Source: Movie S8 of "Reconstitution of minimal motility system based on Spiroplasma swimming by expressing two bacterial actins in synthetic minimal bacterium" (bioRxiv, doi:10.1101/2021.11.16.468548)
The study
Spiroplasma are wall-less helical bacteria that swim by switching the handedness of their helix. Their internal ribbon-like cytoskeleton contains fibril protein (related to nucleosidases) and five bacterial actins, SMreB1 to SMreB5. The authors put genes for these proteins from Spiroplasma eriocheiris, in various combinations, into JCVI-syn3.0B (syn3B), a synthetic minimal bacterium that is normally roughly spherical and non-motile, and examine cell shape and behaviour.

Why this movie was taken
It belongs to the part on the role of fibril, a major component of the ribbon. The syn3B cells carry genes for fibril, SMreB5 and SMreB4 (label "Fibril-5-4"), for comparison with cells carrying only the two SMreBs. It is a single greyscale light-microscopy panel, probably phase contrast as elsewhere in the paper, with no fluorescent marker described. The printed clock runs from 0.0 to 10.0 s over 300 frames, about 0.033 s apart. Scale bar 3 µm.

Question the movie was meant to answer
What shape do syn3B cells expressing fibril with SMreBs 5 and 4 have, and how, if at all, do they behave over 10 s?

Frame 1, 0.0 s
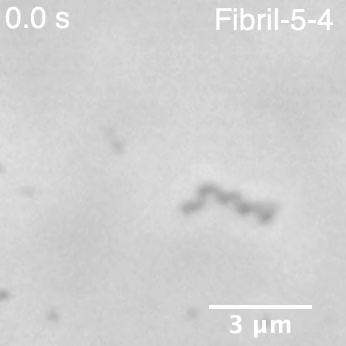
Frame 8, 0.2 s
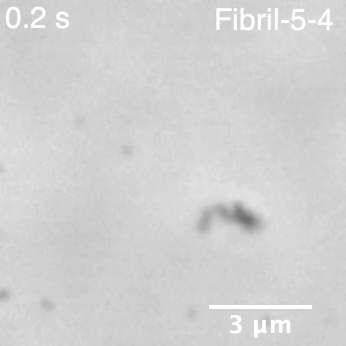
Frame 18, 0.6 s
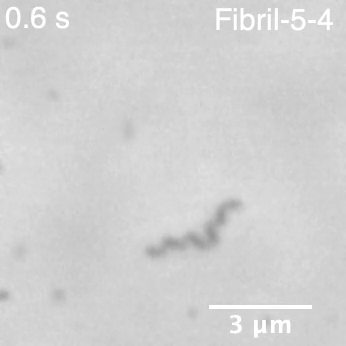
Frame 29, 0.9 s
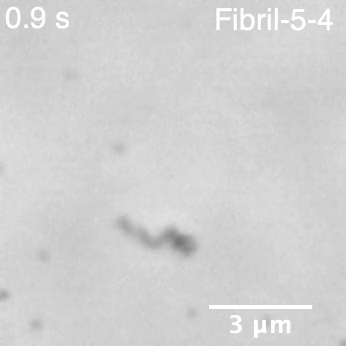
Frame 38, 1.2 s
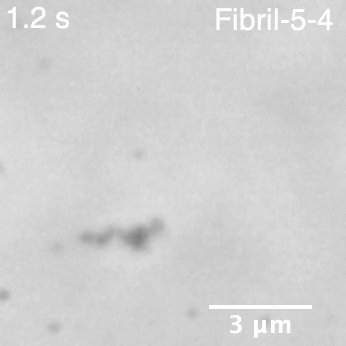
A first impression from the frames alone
Kinks repeatedly start at the same end, although only three Spiroplasma proteins were added. In the clearest bouts (0.0-1.2, 7.3-8.0 and 9.2-10.0 s), each new bend starts at one end and runs to the other, often as the previous bend leaves. No traceable bend clearly runs backwards. In Spiroplasma, start-site polarity is linked to a tapered tip with a dumbbell structure, and no added gene here is described as encoding one. Polarity may therefore come from the scaffold itself, for example from filament polarity, a protein gradient along the body, or an attachment to old syn3B pole material. End identity is lost in the compact stages, so consistency is shown within bouts but not across the whole 10 s.

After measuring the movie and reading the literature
Bends often keep starting at one end
In one minimal cell given only two Spiroplasma actins, all 8 tracked bends ran away from the same end over 6.5 seconds; the first reader's three-protein cell suggests the same, but only this 1 of 11 engineered cells passed both of our tests.

Three tests the claim needs could not be run: many cells per construct, a mark on one end through the folded stages, and electron microscopy of the ends in this strain. So whether an end keeps its role for long, and what sets it, is untested.

Spiroplasma swims by sending bends, the borders between left- and right-handed helix, from its tapered front to its rear; a dumbbell-shaped core in the front is thought to set direction (PMC5289999, PMC8432965). The first reader saw bends repeatedly start at one end of a minimal cell carrying only fibril, SMreB5 and SMreB4.

In that movie about nine bends in three bouts run from the same end by eye, and a direction-blind tracker confirms five, all one way. In all six readable stretches the body advances toward the origin end, and in the two longest bouts floating particles do not move with it. But the pooled direction index, +0.31, barely passes its null of +0.30, two short stretches have the opposite sign, and the ends are lost when the cell folds.

The strong case is one cell with SMreB5 and SMreB4 without fibril (Movie S5). It stays readable for 6.5 s: 8 bends one way, none back, and at most one back across 15 analysis settings; index +0.39 against a null of -0.20 to +0.24. A Delta-MreB2 cell gives 5:0 and swims toward its origin end, but its index lies just inside its null and light smoothing gives 8:3. As a control, four native Spiroplasma cells with tracked bends were all one-way and swam toward the origin end.

Against a rule: syn3Bsw, Delta-MreB3 and Delta-MreB4 cells are mixed (4:3, 3:3, 2:1), and the mCherry-tagged SMreB5-4 cell shows no bias. In all, 1 of 11 engineered cells passes both tests. Even the 5-4 cell has one bend that appears near the other end and stalls (frames 169-179).

Lasting polarity of the scaffold, a short memory in the end that just switched, or an inert old pole all remain possible. Fig S1 confirms that no tip gene was added; absence of a dumbbell was shown only for syn3Bsw (Fig 1I).

The source scores no bend origin; Fig 1F silently shows three same-way tracks in one cell. The nearest study found bends 'initiated irregularly' and suggested the dumbbell is needed to place them (PMC9663586); a 2026 review already proposes SMreB5 sheet asymmetry (PMC13310574). What is left as new is one well-measured two-actin cell, with the Fibril-5-4 cell as supporting evidence.

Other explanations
Short memory without fixed polarity (the end that just switched is ready to switch next; may change after a pause): fits one-way bouts and unknown end identity across compact stages. Not tested; needs an end mark. 35%.
Leftover syn3B body or old pole as an inert rear: in SMreB5-1 a dark blob (2946 against 1612) lies opposite a weak bias (index 0.07, inside null), and in Fig 1F a blob lies opposite the arrows. Against: ends nearly equal in 5-4 (1924 against 1693), main (7658 against 7105) and Delta-MreB2 (1373 against 1343), although B is darker than A in 74% of 5-4 frames. Not excluded; 20%.
Chance among 11 cells: possible for the main movie and Delta-MreB2, unlikely for 5-4. 10%.
Barber-pole effect of a rotating helix: axis is smoothed, bends are visible corners, the same code gives no bias in mixed cells. With light smoothing it may add false tracks (Delta-MreB2 3:8). Under 5% for 5-4.
Flow or drift: rejected for 5-4 and for main bouts 1 and 2 by particle motion; not testable for frames 272-300.
Label swaps: 5-4 ambiguous only at frame 80, outside the long bout; a real weakness in the main movie.

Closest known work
NEAREST, opened: PMC9663586, Lartigue 2022, Mycoplasma capricolum with S. citri mreB1-5 and fibril. Same: wall-less host, travelling bends, no dumbbell. Differs: bends 'initiated irregularly', no efficient swimming; dumbbell suggested to be needed to place the first kink at the extremity. Left as new: one two-actin cell with 8 of 8 same-way bends.
PMC9710875 (opened): published version of the source; does not score bend origin.
PMC5289999 (opened in part): S. eriocheiris swims tip-first (30 of 35 cells), with reversals; native dumbbell.
PMC8432965 (opened in part): dumbbell may trigger and direct switching; kinks sometimes reverse.
PMC13310574 (opened in part): model proposing 'the dumbbell structure and/or the asymmetric structure of the SMreB5 sheet' as symmetry breaker, so scaffold polarity is already proposed.
PMC13310577 (opened in part): syn3B with MreB4/5 shows a travelling kink; passages read do not score origin; movies not seen.
PMC7099143: not available, not read.

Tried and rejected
Two-segment line fit: fails when two bends coexist; replaced by curvature kymographs.
Compact frames (most of 62-212 and 244-270): not scored.
End darkness as general predictor of origin: rejected.
'Fewer proteins give more polarity': one cell per construct; not claimed.
Delta-MreB1: touches a static object, too few frames. S7: traces gap early, 138-295 scored and not one-way. Delta-SPE_1229: index 0.04, 0:1. Delta-Fibril: index -0.20 at the edge of its null, no standard-threshold tracks; not counted.
5-4 early bout (frames 1-76): 3:0 at the loose threshold but no movers at the standard one; not counted.
Loose-threshold lean in Delta-MreB3 (5:1) disappears at the other thresholds (3:3, 1:1).
syn3Bsw in S1: one moving track in two track segments near one place; uninformative.
With 20-frame blocks and a lag of 3 frames, two of ten 5-4 blocks are flat (-0.00, -0.03).

